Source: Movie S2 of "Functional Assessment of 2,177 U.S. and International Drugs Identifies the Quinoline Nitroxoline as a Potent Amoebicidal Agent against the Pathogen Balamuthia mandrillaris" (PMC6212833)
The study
The authors screen clinically approved drugs for activity against Balamuthia mandrillaris, a free-living amoeba that infects the human brain, and test a candidate in cultured human cells and brain tissue slices.

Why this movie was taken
It is the infected, no-drug condition of the brain slice model. Primary human cortical slices, 300 µm thick, were inoculated on their surface with 10,000 B. mandrillaris trophozoites (the proliferative form) in medium with vehicle (DMSO) only; the medium below was replaced at 20 h. The movie was taken at the edge of a slice 4 days after inoculation. It is a single-panel live bright-field time-lapse with no fluorescent marker; colours carry no label information. Elsewhere the paper describes trophozoites as pleomorphic, elongated or rounded, often with branched pseudopodia, and the dormant cysts as spherical and generally smaller. The printed clock runs from 0 to 120 seconds, 13 frames, about 10 s apart. Scale bar 200 µm.

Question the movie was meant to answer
What do the amoebae and the tissue edge look like without drug, and what, if anything, moves over two minutes?

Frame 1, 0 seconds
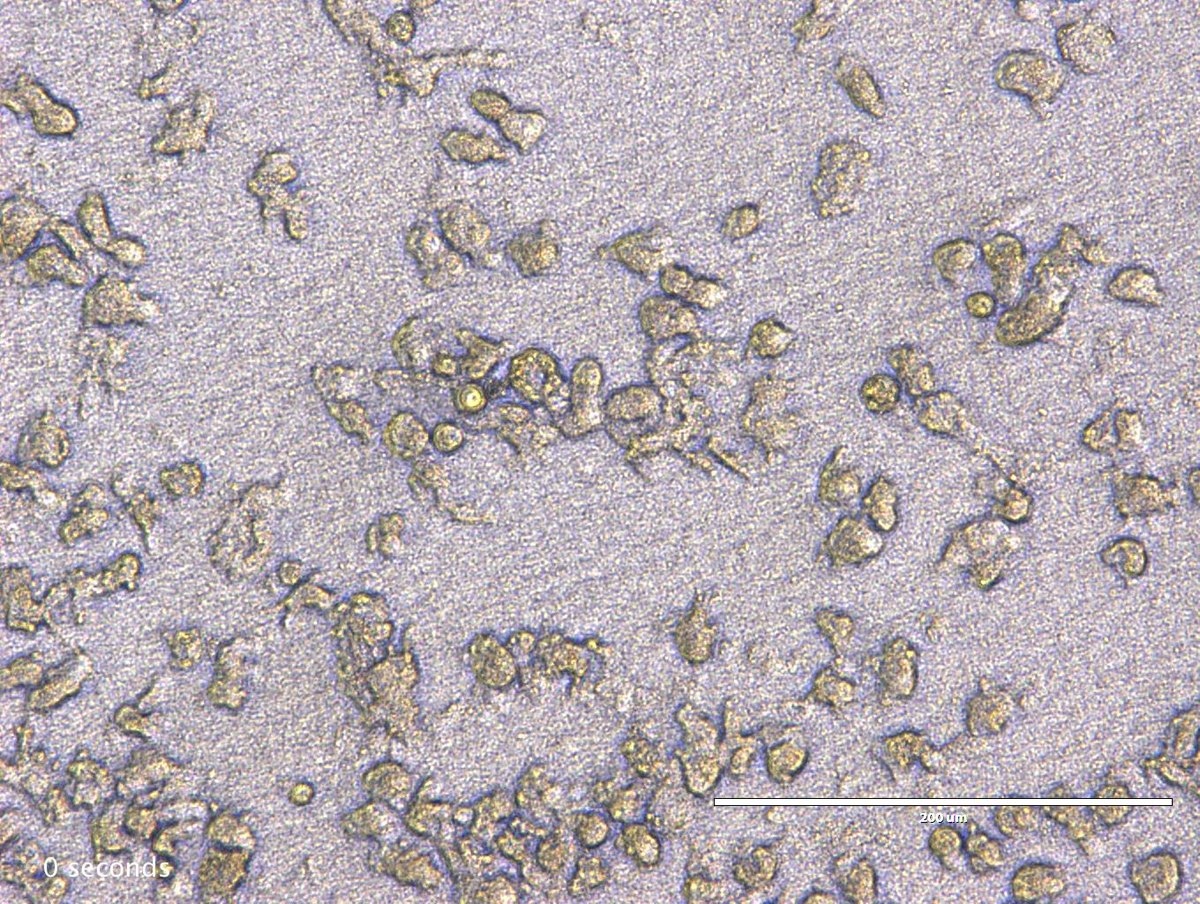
Without drug, *Balamuthia* appears to be thriving beside the cortical slice four days after inoculation, with many amoebae holding the irregular, extended shapes of active trophozoites. A trophozoite probably crawls by pushing out actin-driven pseudopodia. In other cultures it feeds on human neuroblastoma cells by contact: it attaches, pushes invadopodium-like processes into the cell and takes up its protein and lipid, apparently without nibbling off pieces (PMC9235117). Neurons and glia in the slice are therefore probably its food as well as its surroundings. Under stress it can encyst, rounding up inside a resistant wall.

Most bodies here are roughly 15–35 µm across, granular and elongated, lobed or angular. Several bear spiky or branched projections, and one pair in the close-up seems joined by a thin strand, which could be a pseudopod or tissue debris. A few smaller, smooth, refractile spheres could be cysts, rounded trophozoites or freed host cells; bright-field cannot separate these. The cells lie singly and in clumps, densest along the lower margin, with ragged pale material among them that is probably tissue remnant or thinly spread amoeba. No intact sheet of cortex is visible, which fits tissue breakdown or amoebae migrating off the slice, but one frame cannot tell these apart.

The next two minutes test which bodies are alive and moving: trophozoites should remodel their pseudopodia, while cysts and debris should not.

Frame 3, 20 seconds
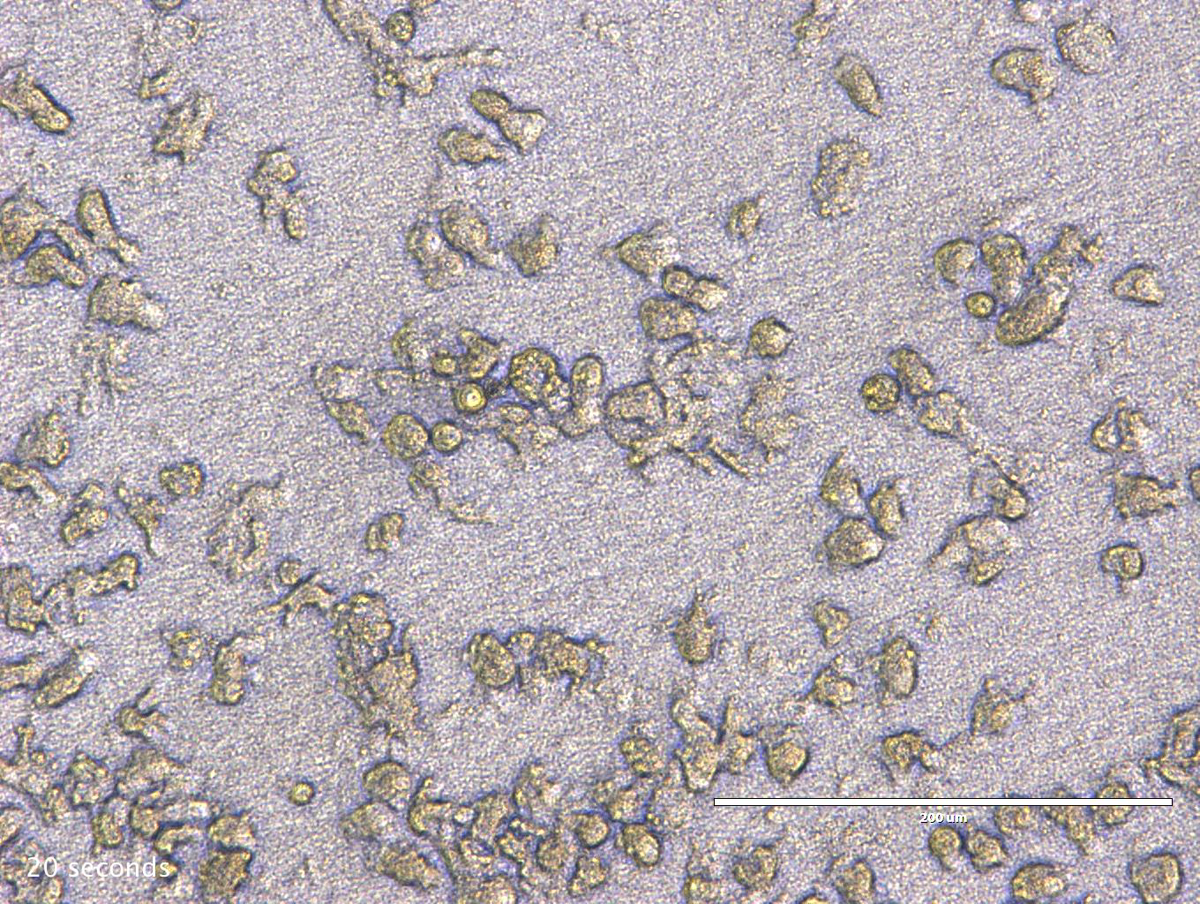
Many of the irregular bodies are live trophozoites, reshaping their edges within 20 seconds, and a few already creep forward by 2–4 µm. The smaller amoeba at one end of the strand slides out a thin, clear sheet that granular cytoplasm begins to enter, as expected of a leading pseudopod. Near this pair, a notched cell narrows its opening, a tailed cell below pulls in a pointed side and becomes compact while keeping its tail, and a rounded cell nearer the dense lower margin turns angular with spiky projections. The broad, lobed cell beneath the strand draws out one side, while a granular lobe stands apart at its far edge. Neighbours change in different directions and the background does not shift, so drift or medium flow cannot explain this. Local actin assembly and cortical contraction probably drive it, with adhesion deciding which cells gain ground.

The small refractile spheres keep their shape and place, which fits cysts, resting amoebae or dead host cells. The strand also persists, so it behaves more like debris or a stable tether than an exploring pseudopod. No ingestion of host material is evident.

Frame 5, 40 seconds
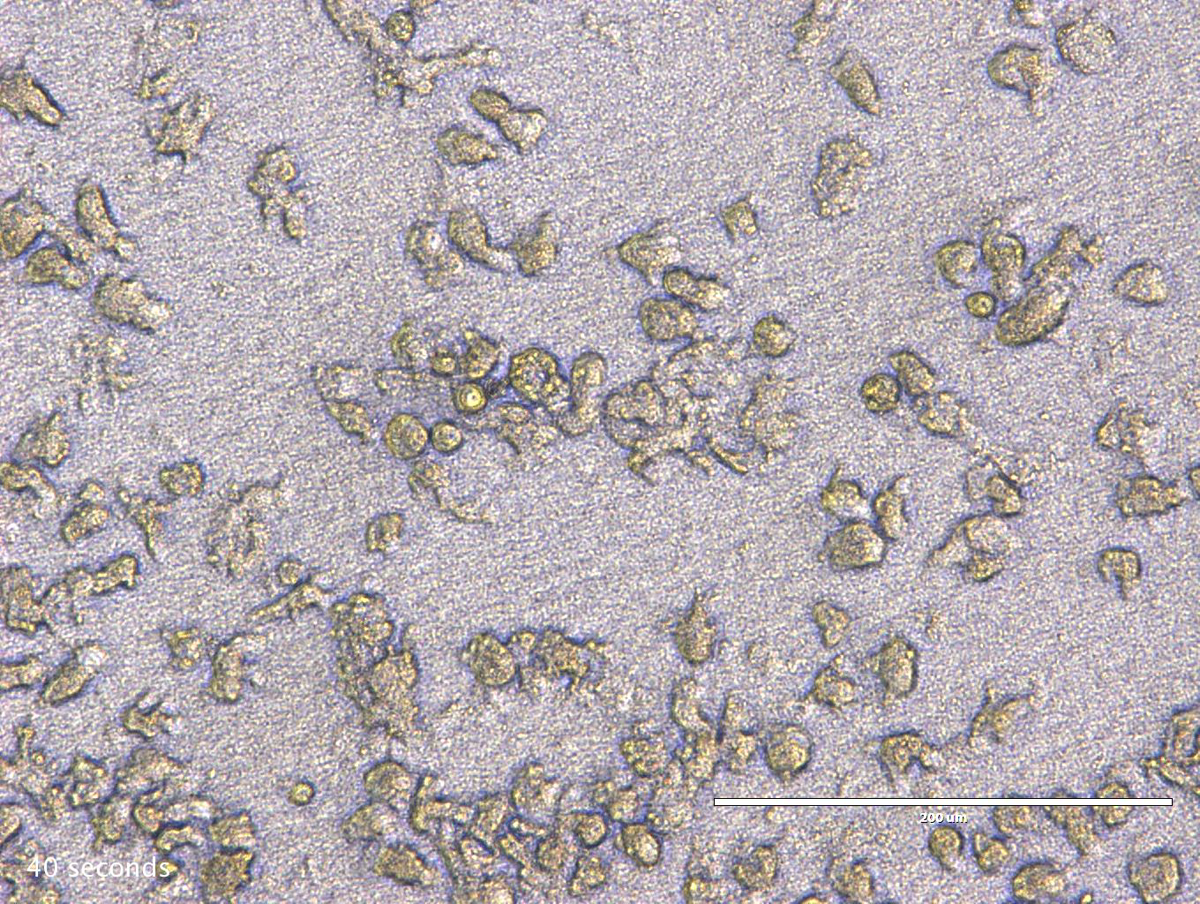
The trophozoites keep reshaping, single cells both contract and extend, and a few go on creeping while most stay in place. The smaller amoeba of the strand-linked pair moves its granular cytoplasm into the clear sheet it laid out earlier, so body follows front, while the strand beside it stays put. Two other amoebae with clear front ends, on the opposite side of the field, each gain another 2–4 µm. The notched cell near the pair, already narrowing earlier, fills in to a ragged, angular body. Below it, the tailed cell bends into a hook and lengthens its tail by several micrometres. A spiky cell nearer the dense margin progressively thins into a curved arc as its side arm broadens, as if cytoplasm were moving into that arm. In the cluster of three, one oval cell becomes crescent-shaped, while a pointed cell near the margin rounds up without becoming a small, smooth sphere, so this need not be encystment.

Cortical contraction probably squeezes cytoplasm toward sites of new actin assembly. Cells without a sustained leading edge move little by such probing. The small refractile spheres stay put, and ingestion is still not visible.

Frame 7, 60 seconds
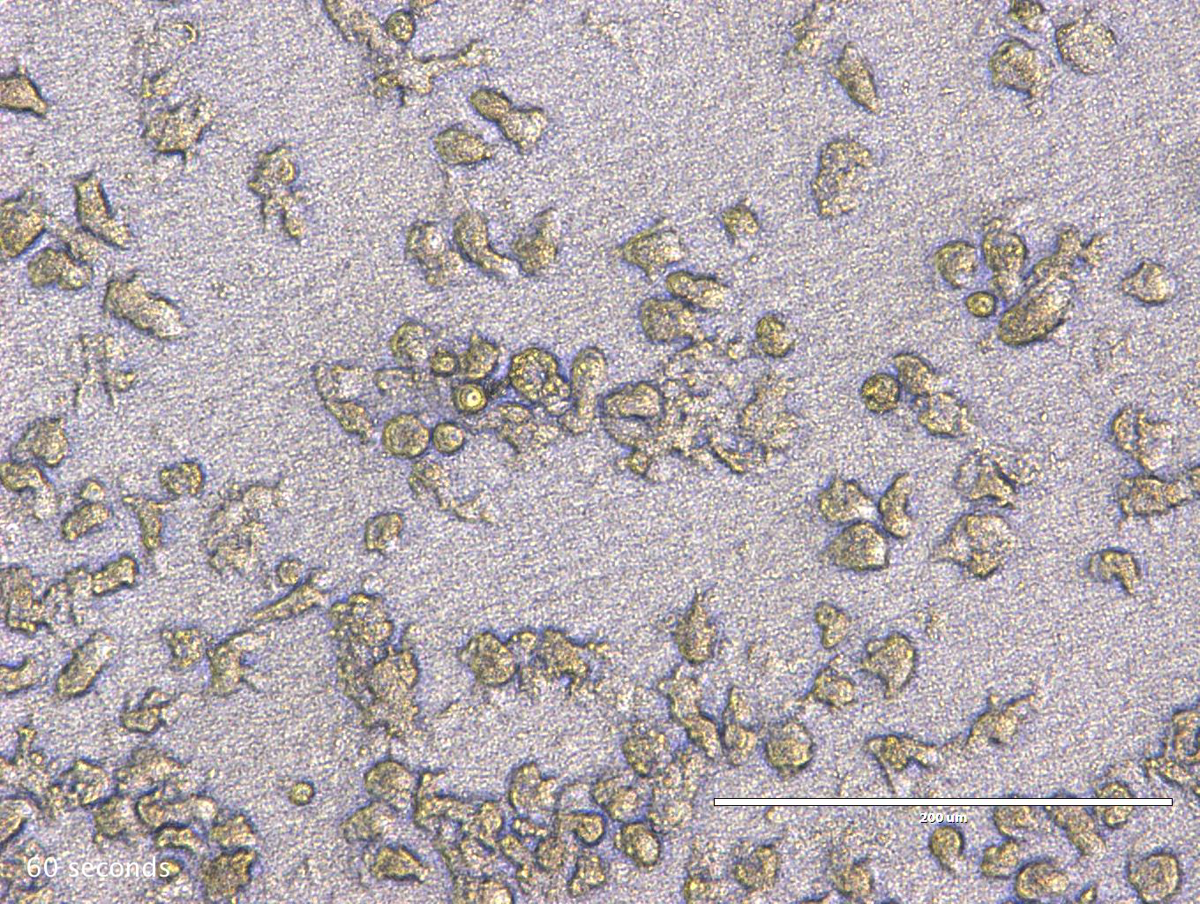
Some trophozoites now show clear net displacement, though most still probe in place. The long oval amoeba, on the side opposite the strand-linked pair, becomes smoother and longer as its front advances by roughly 7–10 µm and its rear by about 5 µm, consistent with frontal protrusion coupled to rear retraction. The smaller amoeba of the pair draws its body away from its neighbour beneath and becomes triangular behind its clear sheet. The strand itself stays within about 1 µm of its old line and stands out as a dark bar along the cell's flank, so it is probably a fibre or remnant the amoeba lies against rather than a retracting process. Beneath the pair, the broad lobed cell draws in its tapering arm, becoming a compact polygon with a short point. Near the dense margin, one trophozoite lengthens a fine spike, while the neighbour that had thinned to an arc spreads again and reaches toward it.

Unconnected cells throughout the field change more between 50 and 60 s than in any other step, so the real gap was probably longer there and this is not a shared burst of speed. The small refractile spheres remain still, and no uptake of host material is clear.

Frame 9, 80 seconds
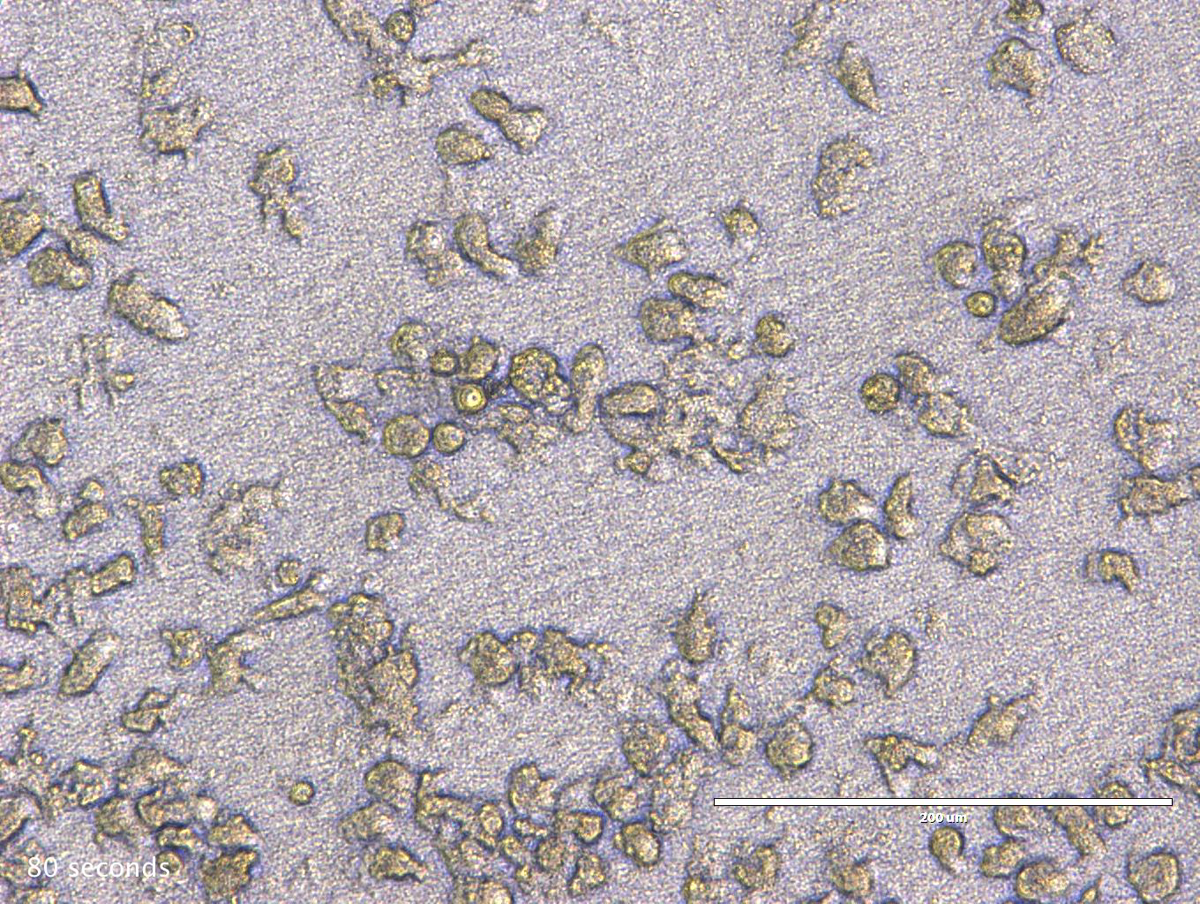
The trophozoites keep redistributing cytoplasm into and out of local protrusions, with only slow travel. The broad amoeba beside the cluster of three pulls in more of its pointed side process, while the granular lobe it has carried at its far edge since the start becomes rounder and more sharply set off. Cortical contraction probably gathers cytoplasm into the body and lobe as the arm shortens. A host fragment or small cell held at the amoeba's surface could look similar to the lobe, so this is not evidence of feeding. The smaller amoeba above it keeps its triangular granular body beside its thin clear sheet, and the strand along its flank does not move.

Within the cluster, the crescent-shaped cell narrows and straightens while its two companions change much less, again pointing to control within each cell. In the central clump, a compact body flattens and lengthens inside a rounded outline that already surrounded it, and the dark slit beneath it sharpens. The long oval amoeba gains another 2–3 µm. Elsewhere, pointed trophozoites turn blunt or rounded, but still without becoming small, smooth spheres, so retraction is likelier than encystment. The refractile spheres do not change, and the pale tissue-like material shows no clear loss.

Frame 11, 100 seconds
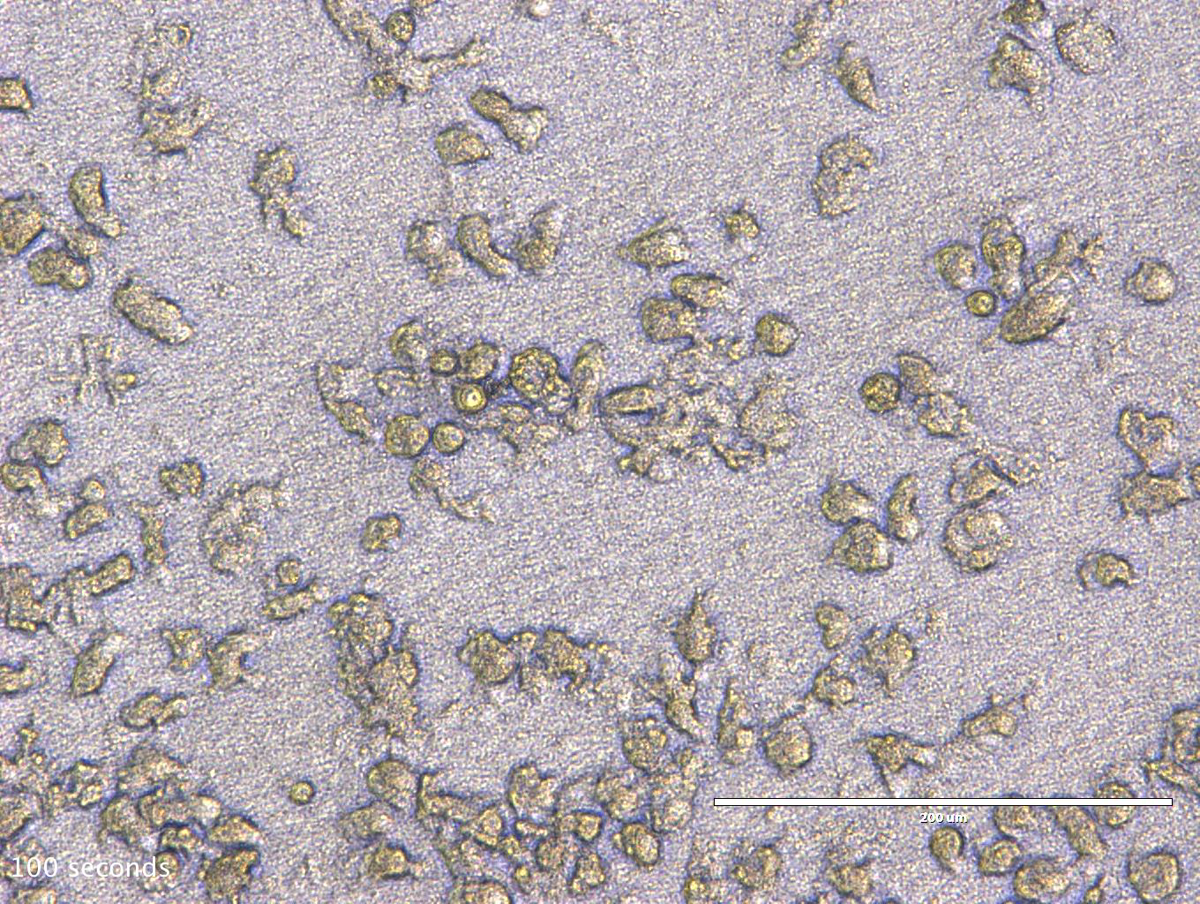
Trophozoites keep alternating between drawing in and pushing out, and a few convert this into slow displacement. The spindle-shaped amoeba beside the large mid-lower clump pulls in its long tapered end, becoming a shorter, blunter body with a clear lobe at the other end, while a nearby angular cell smooths into an oval. Near the dense margin, the opposite happens: a compact trophozoite becomes ragged with short spikes. Such opposed changes fit independently controlled actin protrusion and cortical contraction. The long oval amoeba that had advanced earlier keeps its shape while both ends shift about another 2 µm in the same direction, so its polarity has probably persisted. The smaller amoeba beside the strand pushes a clear lobe out from the side away from it.

In the broad amoeba beside the cluster of three, a pale rim widens around the granular interior, leaving a curved border between them, and the granular lobe remains at the far edge. A thin margin spreading around the cell body fits best, but a folded edge or an object being enclosed remains possible, so feeding is still unproven. The refractile spheres stay inert, and the tissue-like material shows no clear loss.

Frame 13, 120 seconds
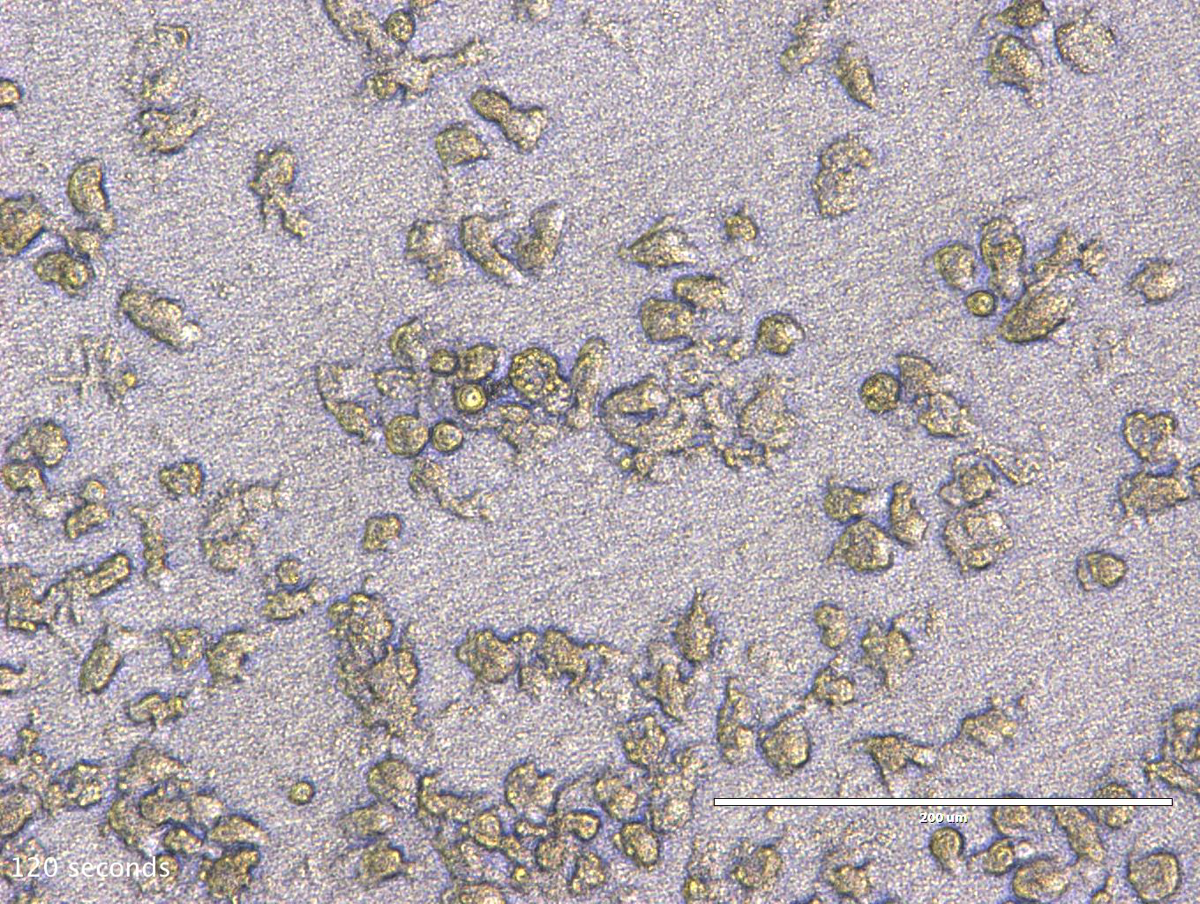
The trophozoites end the two minutes still remodelling, and the long oval amoeba still seems polarised. It shifts another 2–3 µm the same way, and the clear cap it has carried at its front throughout now stands out as a rounded lobe. Contraction probably drives cytoplasm forward there, as a blunt pseudopod or bleb. The smaller amoeba of the once strand-linked pair pulls its body clear of the strand, which is left behind as a separate thin bar, and pushes a pale rounded lobe forward from its opposite side. The strand was therefore not part of this cell's moving front.

The broad amoeba beside the cluster of three turns from rounded to boxy, and its internal border straightens with it. That favours a folded or spreading cell margin, and no closed food vacuole is evident. In the central clump, the elongated body keeps its place within the rounded outline, the slit beside it persists, and a small clear lobe appears at the body's end. This could be an amoeba lying on or curling around something, so uptake remains unproven. Toward the opposite side, a notched cell closes into a compact, rounded body with a pale flap, too briefly to call encystment.

The small refractile spheres kept their places within about 2 µm. The movie thus shows living, active amoebae without drug, but tissue destruction is too slow, or too indistinct, to see here.

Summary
*Balamuthia* trophozoites probably move by assembling actin behind pseudopodia while their contractile cortex redistributes cytoplasm. Adhesion turns some of this probing into crawling. At 0 s, many lobed, angular and spiky bodies surround ragged, tissue-like material. By 20–40 s, neighbours are independently retracting and extending processes, and a few are already creeping forward.

Over 120 s, the long oval amoeba advances roughly 15–20 µm, about half a body length, behind a clear front lobe. Another elongated amoeba with a clear front advances about as far. The smaller amoeba of the strand-linked pair spreads a clear sheet, fills it with granular cytoplasm and moves 15–20 µm, leaving the strand behind. The tailed cell shifts about 10 µm while bending into a hook and closing into a compact body. Another cell almost leaves the field. These crawlers cover about 8–12 µm per minute in differing directions, and the background is steady, so drift is ruled out.

The broad amoeba draws in its arm by 60 s, then shows a pale rim by 100 s and turns boxy by 120 s. Small refractile spheres stay in place. I saw no definite ingestion, division or encystment, and mechanisms inside the cells are inferred.

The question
Without drug, abundant irregular bodies matching trophozoites are alive and active at day 4. Frames at 0, 40 and 60 s show the reshaping best, and 0 against 120 s shows net crawling. Small spheres, which could be cysts, rounded amoebae or host cells, are few and immobile.

No intact cortex or sharp tissue border is visible, only clumps and pale remnants. The study's uninfected, drug-free movie keeps a dense sheet of cells with a sharp edge and almost no movement, and its nitroxoline-treated infected movie also keeps a tissue border, with mostly still, rounded bodies beside it. A second untreated infected movie looks like this one. Loss of the edge therefore goes with untreated infection and probably reflects host tissue destroyed before filming. In neuroblastoma monolayers, the amoebae destroyed the whole layer in two days (PMC9235117). Two minutes still cannot show invasion or a killing rate.

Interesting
1. Persistent crawling beside stationary probing. Several amoebae keep a direction behind a clear front while many neighbours reshape in place. Polarity or adhesion may differ between cells, or food contact may hold some still. The difference is fairly certain, its cause is not. Longer tracking on defined substrates, with actin labelling and inhibitors, would test this.

2. Pale material that changes shape. Long processes beneath the central clump become shorter and more granular between 0 and 120 s. A pale threaded patch near the oval amoeba gathers a compact, refractile bead from about 40 s. These could be thinly spread amoebae, retraction fibres or degrading matrix, with focus contributing. Confidence is moderate for change, low for identity. Separate amoeba and host labels in confocal stacks would distinguish them.

3. Possible enclosure. In the central clump, a body lies inside a rounded outline from the start, then flattens as the slit beneath it sharpens between 60 and 100 s. Feeding, overlap and folding are all possible, and confidence is low. Labelled host cells with a pH-sensitive dye would reveal uptake.

